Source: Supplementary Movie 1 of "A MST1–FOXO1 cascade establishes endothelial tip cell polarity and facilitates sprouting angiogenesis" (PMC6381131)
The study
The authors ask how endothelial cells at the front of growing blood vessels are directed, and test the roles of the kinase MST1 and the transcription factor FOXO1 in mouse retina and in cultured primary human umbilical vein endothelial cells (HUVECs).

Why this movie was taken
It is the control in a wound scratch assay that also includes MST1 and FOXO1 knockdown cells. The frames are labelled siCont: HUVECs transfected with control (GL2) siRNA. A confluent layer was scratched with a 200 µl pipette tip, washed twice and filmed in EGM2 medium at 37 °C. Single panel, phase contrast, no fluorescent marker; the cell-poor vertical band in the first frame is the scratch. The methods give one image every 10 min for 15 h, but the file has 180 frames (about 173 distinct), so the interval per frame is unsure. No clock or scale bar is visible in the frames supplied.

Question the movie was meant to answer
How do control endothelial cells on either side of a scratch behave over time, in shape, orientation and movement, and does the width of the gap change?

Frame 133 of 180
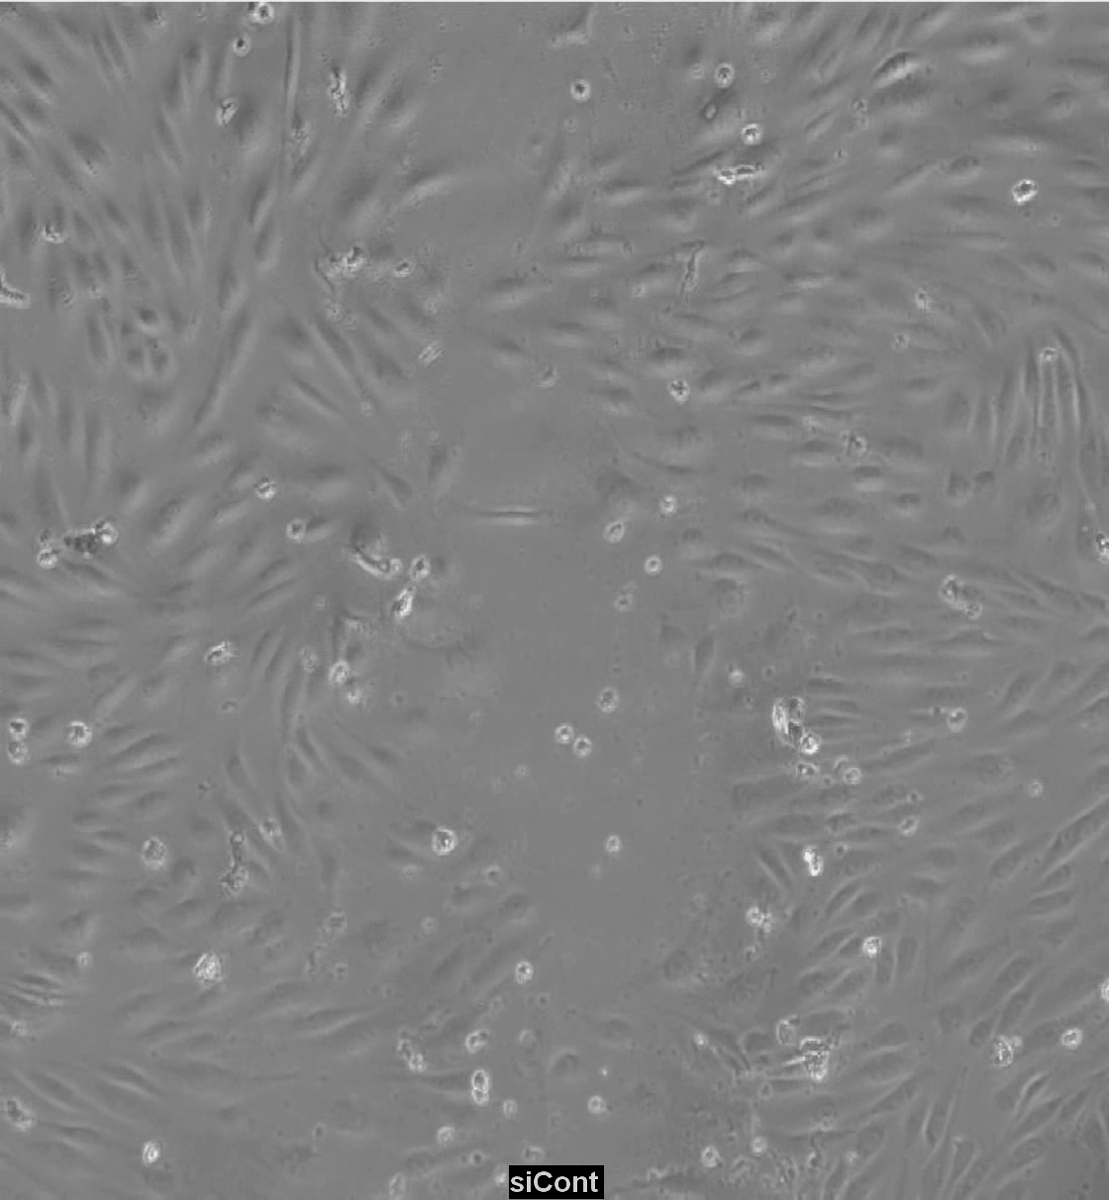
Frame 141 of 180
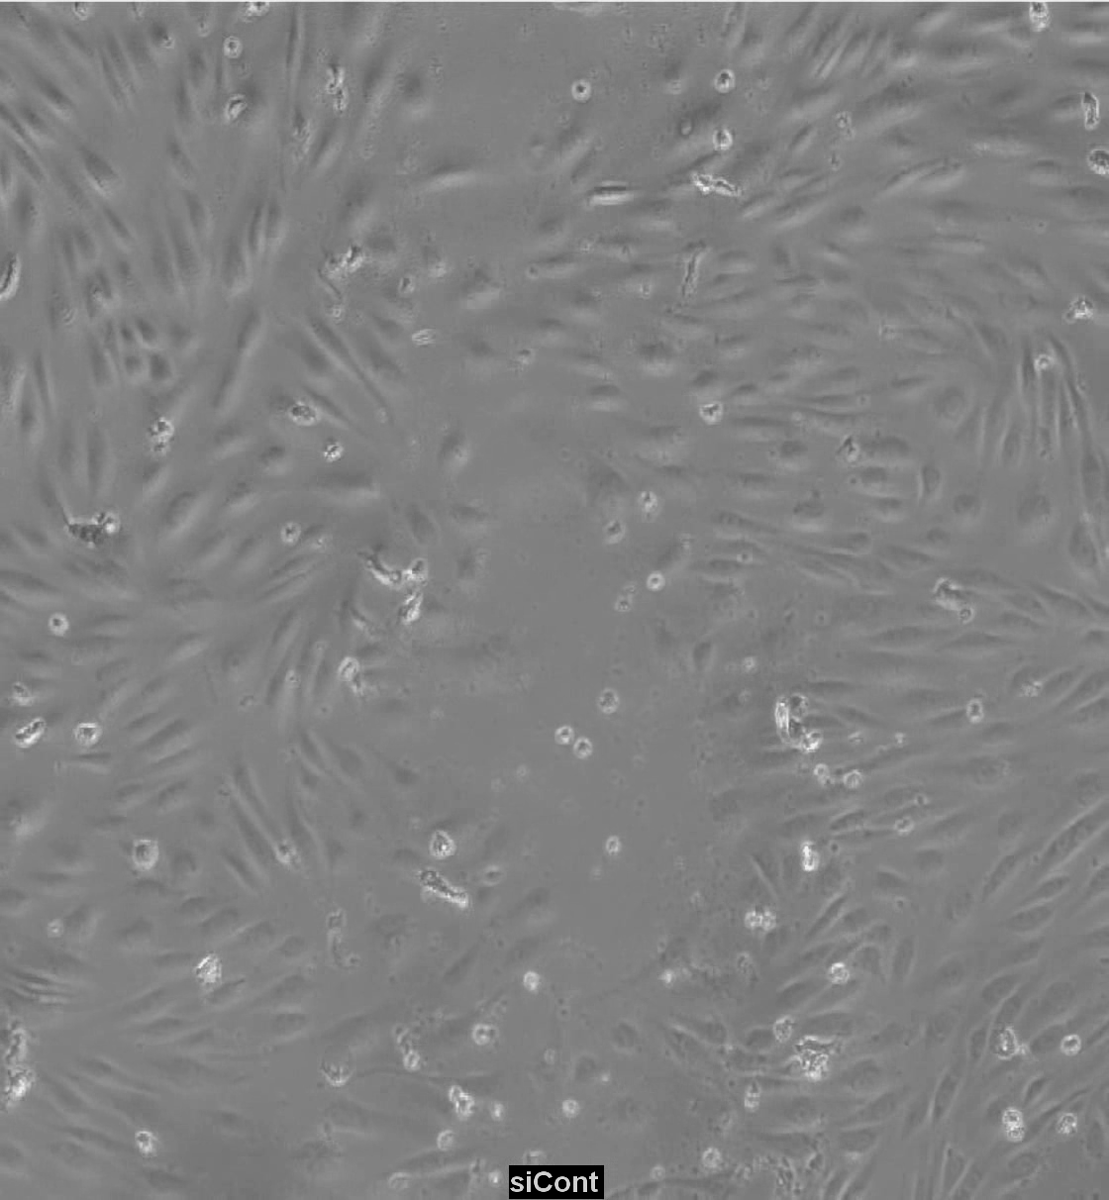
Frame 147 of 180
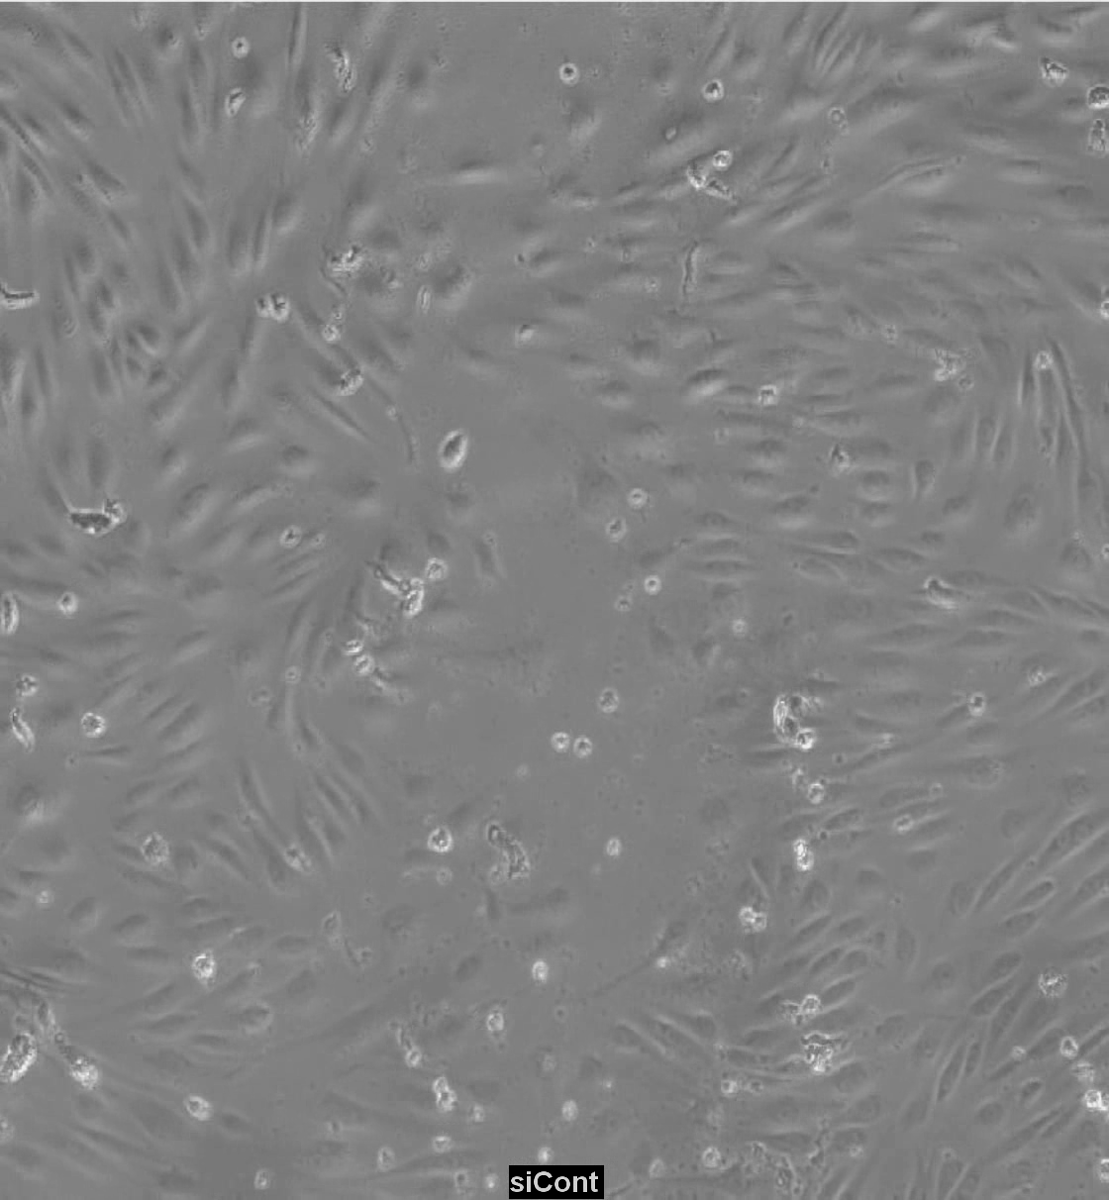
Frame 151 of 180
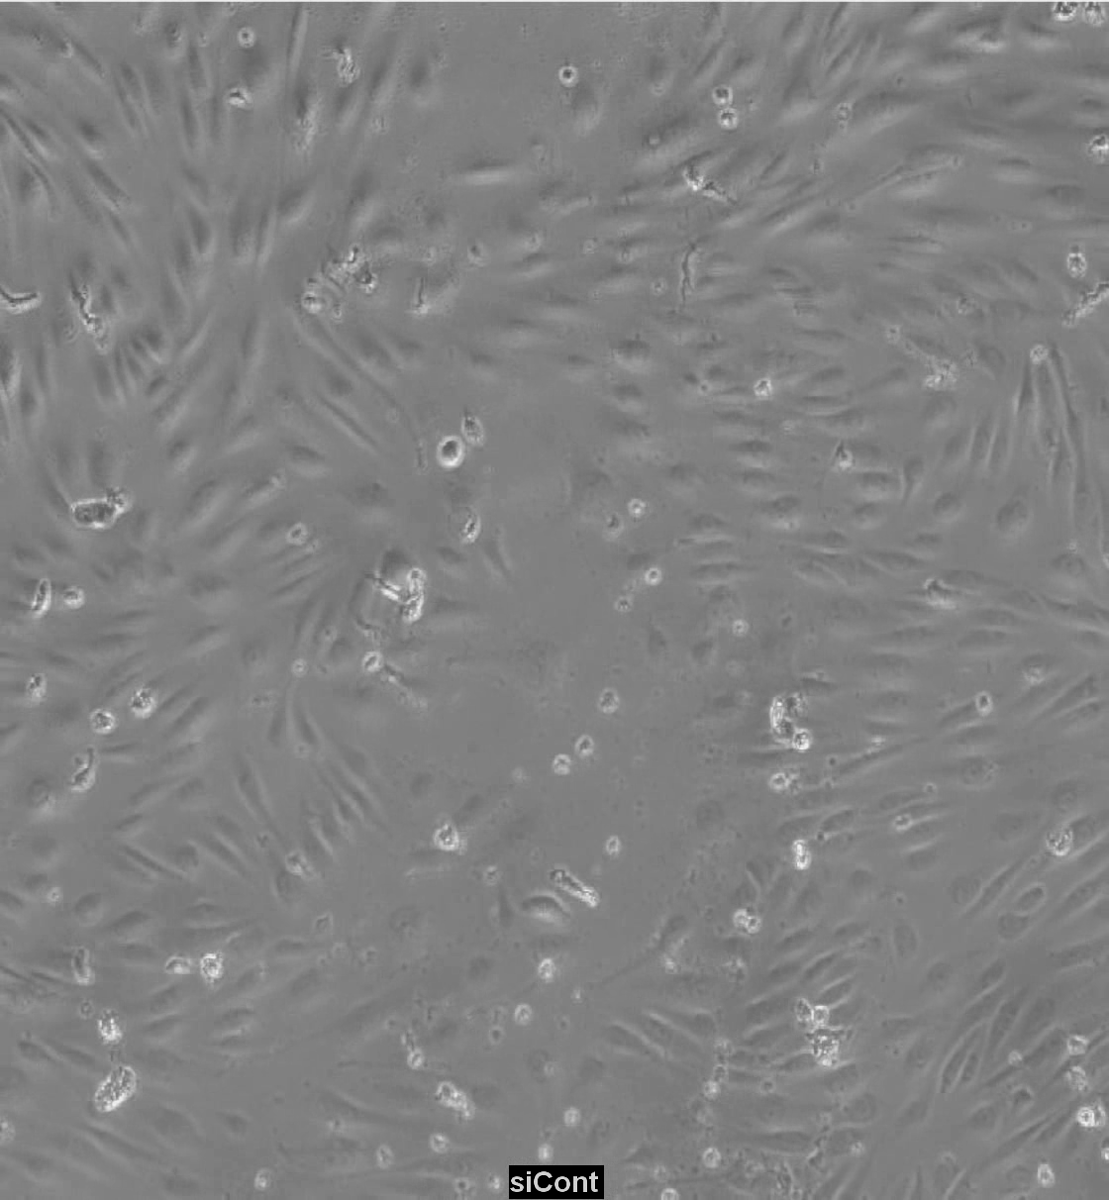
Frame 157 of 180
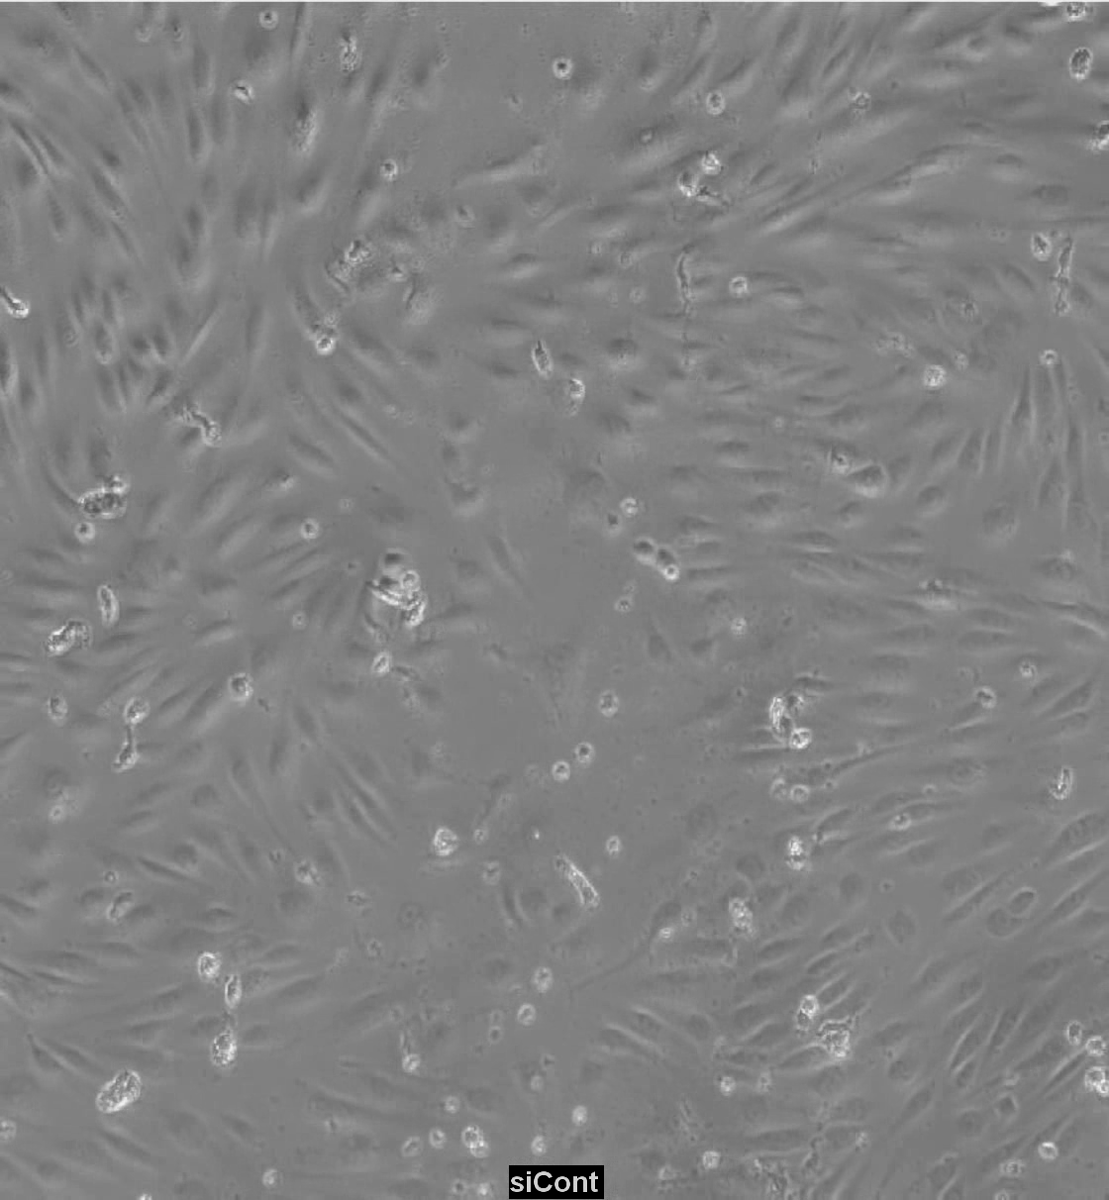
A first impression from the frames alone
Two modes of mitosis in one endothelial sheet: narrow cells divide in line almost without rounding, flat cells round fully. Frames show: at the upper front a cell becomes narrow and bright (about 141) and by 147 gives two bright cells in line that draw apart. A spindle cell behind the middle right front likewise becomes two cells in line (about 128-133). In contrast, a flat, dim cell in the gap beside the left margin becomes a bright oval, then a sphere (147-151), and yields two flattening cells by 157-159. Known: most adherent cells round in mitosis, and elongated endothelial cells have been reported elsewhere to divide while keeping their interphase shape. Inference: shape before division, set here by free space and stretch, may select the mode. Division without rounding could keep junctions and traction at the front. Only a few events, and the narrow ones are less certain.

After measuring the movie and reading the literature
Most dividing vessel cells here never fully round
In one film of a scratched sheet of human vein endothelial cells, 13 of the 16 divisions we could follow split without a nearly round stage, in a graded range of shapes and not two clean types.

Said first: the test that the 'two modes' idea needs, whether earlier shape predicts mitotic shape, did not support it (rho 0.29, P 0.28, n=16). The decisive tests, a nuclear and membrane label and faster imaging, cannot be run on this film.

The events themselves are real. Each image is shown twice, about 10 min apart. At the upper front a spindle cell (f140) becomes a bright narrow body (f142), then two cells in line (f144) that part and flatten. A second narrow division lies at (764,392), f126-132; it is probably the 'middle right' event, though the crops first searched there held none. The rounded division is also there, f146-156, but that flat cell passes through a spindle shape before becoming a sphere.

I then looked at 613 candidates across the film and followed 16 divisions. The outline just before separation runs from 1.1 to 3.5 with no clear break. Three of 16 are nearly round; ten of 16 are at least twice as long as wide. At least four stay narrow over two or more images, so sampling alone does not explain them. Condensation takes 20-40 min whatever the shape.

There are exceptions both ways: a long cell rounds completely (f92-98), and a flat, round-looking one narrows to a streak (f80-86). A weak influence of prior shape remains possible with so few hand-measured cells. Free space was not measured; a narrow division occurs at the front itself.

In the siMST1 film 15 usable divisions also form a range, 1.2 to 2.9; two are nearly round, but only four reach twice as long as wide. So 'not fully round' repeats, while 'strongly elongated in most' does not. No clear division was found in the siFOXO1 or tracked control films, which proves nothing because the search was not validated there.

The source paper studies migration and polarity. The passages read, Fig. 7 and Supplementary Fig. 8 do not treat mitotic shape. The idea is already published: PMC7619237 shows endothelial cells switching to 'isomorphic' division when elongated. It also says human endothelial cells in 2D round robustly, and 13 of 16 divisions here do not fit that. What is seen is incomplete rounding in one control and one knockdown field; cause and consequence are untested. I call this a new case of a known kind.

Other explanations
1) Two modes selected by prior shape (the reader's). The test that it needs came out against it: prior aspect ratio, read from shuffled panels 60 min earlier, against pre-separation aspect ratio, rho 0.29, P 0.28, n=16 (0.39, P 0.15 after dropping the f98 cell). The sign is as the reader predicts, and n is too small to exclude a weak link. Counterexamples both ways: an elongated cell (320,812) rounds fully at f94-98; a flat round-looking cell (152,200) narrows to a streak f82-86; a flat cell (548,912) becomes a crescent f152-154. About 10%.
2) Two overlapping cells separating: one body condenses, splits and both parts flatten within 20-40 min, so unlikely (<5%) but a nuclear label is the missing decisive test.
3) Brief rounding missed between images: possible for the f142 cell (one condensed image); about 7% for the set.
4) Free space sets the mode: not measured. The f142 cell divides narrow at the gap front itself, while the f152 cell rounds in the gap. Pre-mitotic contrast, a crude flatness proxy, gives rho 0.26, P 0.32.
5) Floating debris taken for mitosis: frequent here, excluded by movement or lack of flat daughters.

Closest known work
PMC7619237 (opened, passages): 'Interphase cell morphology defines the mode, symmetry, and outcome of mitosis'. Same: endothelial cells, HUVECs included, can divide 'isomorphically', keeping interphase shape, with elongation as trigger; this is the reader's idea, already tested. Differs: it states that human ECs in 2D culture round robustly (metaphase AR about 1, n=60) regardless of interphase shape, and escape rounding in 2.5D/3D or with ROCK inhibition, with micropattern length/width also mattering. Left as new: 13 of 16 plain-dish, scratched-sheet HUVEC divisions without a nearly round stage. Their outlines were measured on cell masks and mine by hand with the halo, so the contrast is suggestive only.
Not opened, abstracts only: PMC4872764, cancer cells staying elongated in mitosis in 3D collagen; PMC7521479, interphase-axis memory despite rounding; PMC4610218, endothelial division in zebrafish sprouts.

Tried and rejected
Automatic aspect ratio by thresholding failed on oblique phase shading. The first transient detector returned mostly floating debris, replaced by one demanding local persistence, which can still miss faint divisions. Middle-right crops at (880,600) and (840,680) held no division at f122-140. Prior shape, flatness and duration did not predict mitotic shape. siFOXO1 candidates enlarged were non-dividing, several binucleate-looking, or debris. The lower share of strongly elongated divisions in siMST1 (4/15 against 10/16) is reported but not read as an effect of MST1: single fields, different focus.

